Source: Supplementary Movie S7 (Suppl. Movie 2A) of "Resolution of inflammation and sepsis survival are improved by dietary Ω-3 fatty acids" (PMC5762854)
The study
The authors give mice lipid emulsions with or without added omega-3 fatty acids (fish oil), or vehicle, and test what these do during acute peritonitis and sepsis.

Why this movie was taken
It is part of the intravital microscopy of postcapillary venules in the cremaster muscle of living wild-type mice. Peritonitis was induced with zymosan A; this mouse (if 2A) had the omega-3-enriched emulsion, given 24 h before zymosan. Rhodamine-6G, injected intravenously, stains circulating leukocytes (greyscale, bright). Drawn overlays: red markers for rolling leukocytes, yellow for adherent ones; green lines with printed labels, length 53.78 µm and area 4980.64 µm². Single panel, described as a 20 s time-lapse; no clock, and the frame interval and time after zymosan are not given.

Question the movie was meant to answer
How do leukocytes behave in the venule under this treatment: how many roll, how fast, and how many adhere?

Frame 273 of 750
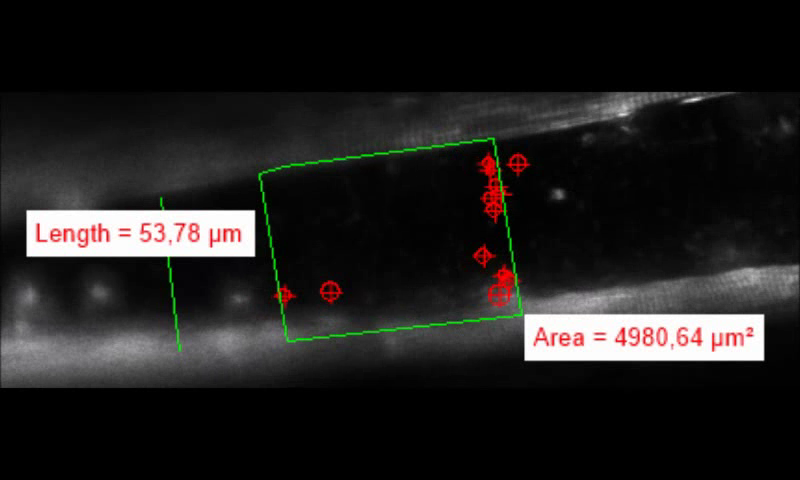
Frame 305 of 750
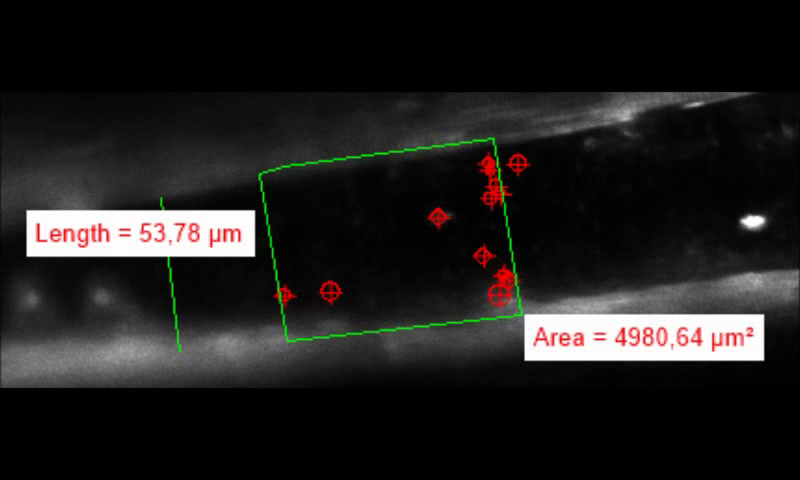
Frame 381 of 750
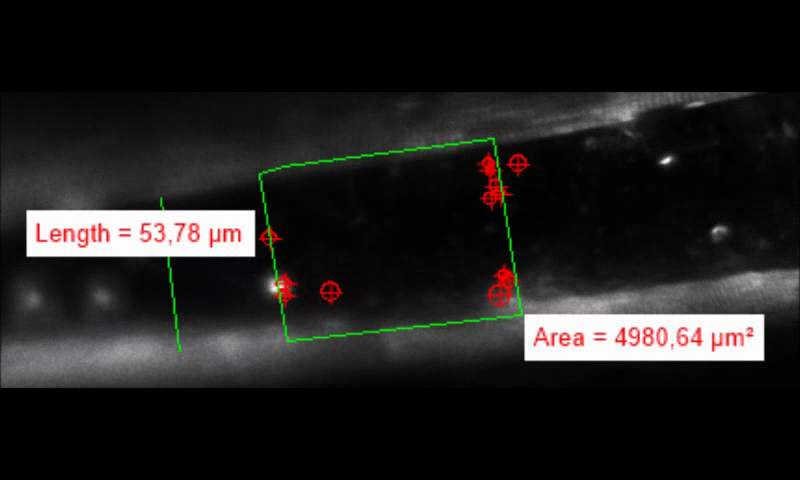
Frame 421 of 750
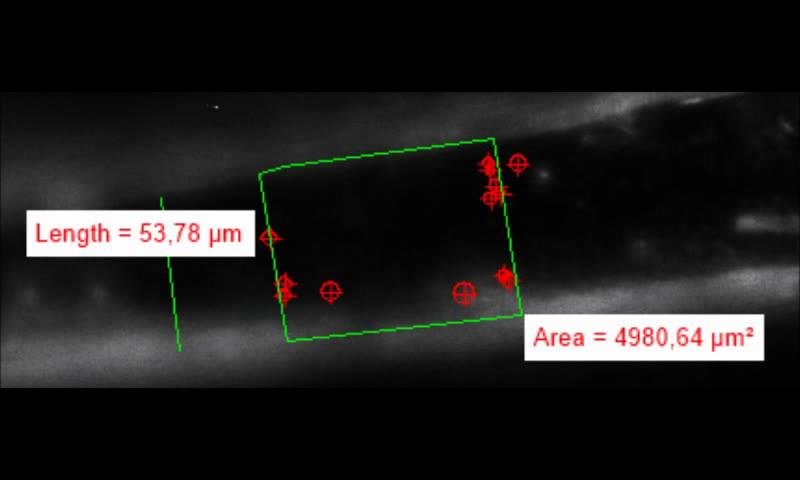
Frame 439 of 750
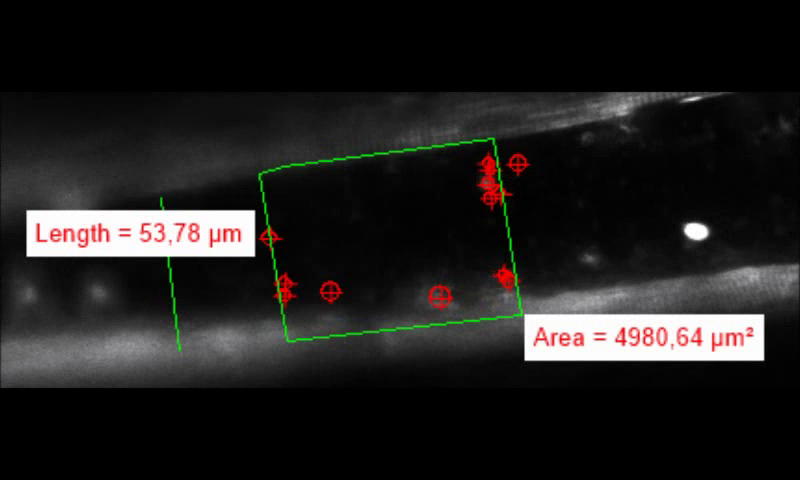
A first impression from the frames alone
Separate rollers quicken at the same place on the venule wall. Seen in frames: the slowest early roller makes its jump (frames 270-273) from about 33 µm upstream of the entry edge. The later leukocyte in this half rises from about 28 to 45 µm/s over nearly the same stretch (407-421). The paired leukocytes make their first joint surge there too (619-623), about 12 s after the first jump. Their paths differ sideways by only a few µm. A slow cell in the other half passes the same axial level at about 13 µm/s (near 458-461), so a whole-vessel change is unlikely. Established: rolling speed depends on local selectin density and shear. Inference: a fixed selectin-poor patch, an endothelial cell border or a local bump in the wall may release cells here. That would also explain the pair's joint surge without a tether between them. Positions are read from sampled frames and only three events define the site.

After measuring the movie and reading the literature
Rolling white cells speed up at one spot
In one mouse venule, three separate rolling events on one side of the vessel (two single white blood cells and a pair) each began their fastest dash at nearly the same point on the wall, though the cause is untested.

The cause of this effect cannot be tested here: no selectin or border stain, no local flow measurement and no longer film exist, and the only other venule, the vehicle movie, showed no significant site agreement between three same-lane rollers. What follows is one site in one vessel.

Leukocytes roll on short-lived bonds, and a sudden dash when a tether breaks is known. The question is whether dashes here belong to the cell or to a place.

In the tissue-registered kymograph, 3 of 3 cleanly tracked upper-half events, at frames 269, 409 and 619, begin their fastest move at x about 588-598 px, 31-34 µm upstream of the counting box. A coincidence within 3-4 µm has p about 0.004-0.007 under uniform, shuffled and shifted nulls, without correction for the observation having been chosen after viewing. Rolling at 16-21 µm/s rises to 50, 51 and 205 µm/s over the next 17 µm. B and the pair slow again soon after; A does not by x 525. A fourth, poorly tracked cell goes from 12 to 56 to 22 µm/s over nearly the same stretch. Streaked cells beside normally moving neighbours exclude a splice.

The other half is mixed. L2 and L4 pass slowly, at 13 and 21 µm/s, but L1 makes its second-largest jump from x 564 and L3 flies over most of the zone. Narrowing of the whole lumen is therefore disfavoured by 2 of 4 cells, not excluded.

A local wall-set site of some kind is the best reading, at about 55%. A selectin-poor patch is one option; a step in the wall and a stationary object beside the zone are others. All three starts fall on tissue-twitch frames, which suggests pulsation as trigger, but no null was run.

Two of the reader's inferences weaken. The site does not explain the pair's joint surge: leader and trailer moved 68 px in the same frames, the trailer leaving about 7 µm upstream, where A and B had rolled on slowly. And there is no general wall map: outside the zone the upper profiles are unrelated (r -0.03), as are the lower ones.

The source paper, in Figure 1b, the passages read and the supplement, gives only mean velocity, flux and adhesion. The nearest opened work shows cells rolling, detaching and reattaching on printed P-selectin lines. What is left as new is a plausible in vivo case of that kind, from three events.

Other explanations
1. Local shear or geometry as the cause (about 25%, a sub-case of a wall-set site). For: the upper wall steps inward near x 630 and a faint stationary object sits near x 585; L1's jump from x 564. Against: L2 and L4 pass at 13 and 21 µm/s, which speaks against narrowing of the whole lumen, but this rests on 2 of 4 cells.
2. Chance coincidence of ordinary tether-break jumps (about 30%). For: n=3, observation chosen after viewing, profiles unrelated elsewhere, jumps occur at scattered places in L1-L3. Against: p about 0.005; E.
3. Pulsation alone (about 10%). For: jump starts coincide with twitches. Against: twitches come roughly every 8-10 frames, far more often than big jumps.
4. Splice, drift or focus artefact (under 3%): streaked cells, normal neighbours, small registered shifts.
5. For the pair's joint surge: coupling or a shared flow burst rather than the site. Leader 598 to 530 and trailer 619 to 551 moved 68 px each in the same frames; the trailer left about 7 µm upstream of the site, where A and B passed at about 16-27 µm/s. This counts against the reader's claim that the site explains the surge without a tether.

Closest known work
Nearest, opened: PMC3110418: HL60 cells on printed P-selectin lines roll along edges, detach and reattach downstream. Same: receptor position decides where rolling cells let go. Differs: artificial surface with a known pattern. Left as new: a repeated dash site in a living venule, in three events, cause unknown.
PMC8230032 (opened): review; rolling speed rises suddenly when a neutrophil tether breaks, in vivo and in vitro. Same: single jumps. Differs: no fixed wall site in the passages read.
PMC7548125 (opened): endothelial CD44/spectrin loss shortens rolling events without changing velocity. Differs: no site-specific skips in the passages read.
PMC11351379 (abstract opening only): heterogeneous endothelial adhesion-molecule expression in septic lung; no rolling-speed map seen.
From memory, not tested: older venule studies (Ley, Damiano, Lipowsky; Kim and Sarelius) tied rolling-speed variation to local shear and P-selectin distribution.

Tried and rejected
Registration averaged the wrong axis; redone in a check. The first track of E locked on a stationary object; redone with background subtraction. A vehicle correlation of 0.84 was rejected because V3's early track was really V2; retracked 0.14. General wall-map idea rejected: upper profiles r 0.47-0.56 (p about 0.015) but -0.03 without the site; lower half -0.01. The statement in my first draft that opposite-half cells do not share the quickening was too wide: true of L2 and L4 only. Not run: a null for twitch timing, a test including E, a correction for choice of observation, and site tracking inside the counting box, where markers cover the cells. Searches in checks gave no paper with fixed-site skips in vivo among the openings shown; many hits were off topic, so absence in print is weakly tested.

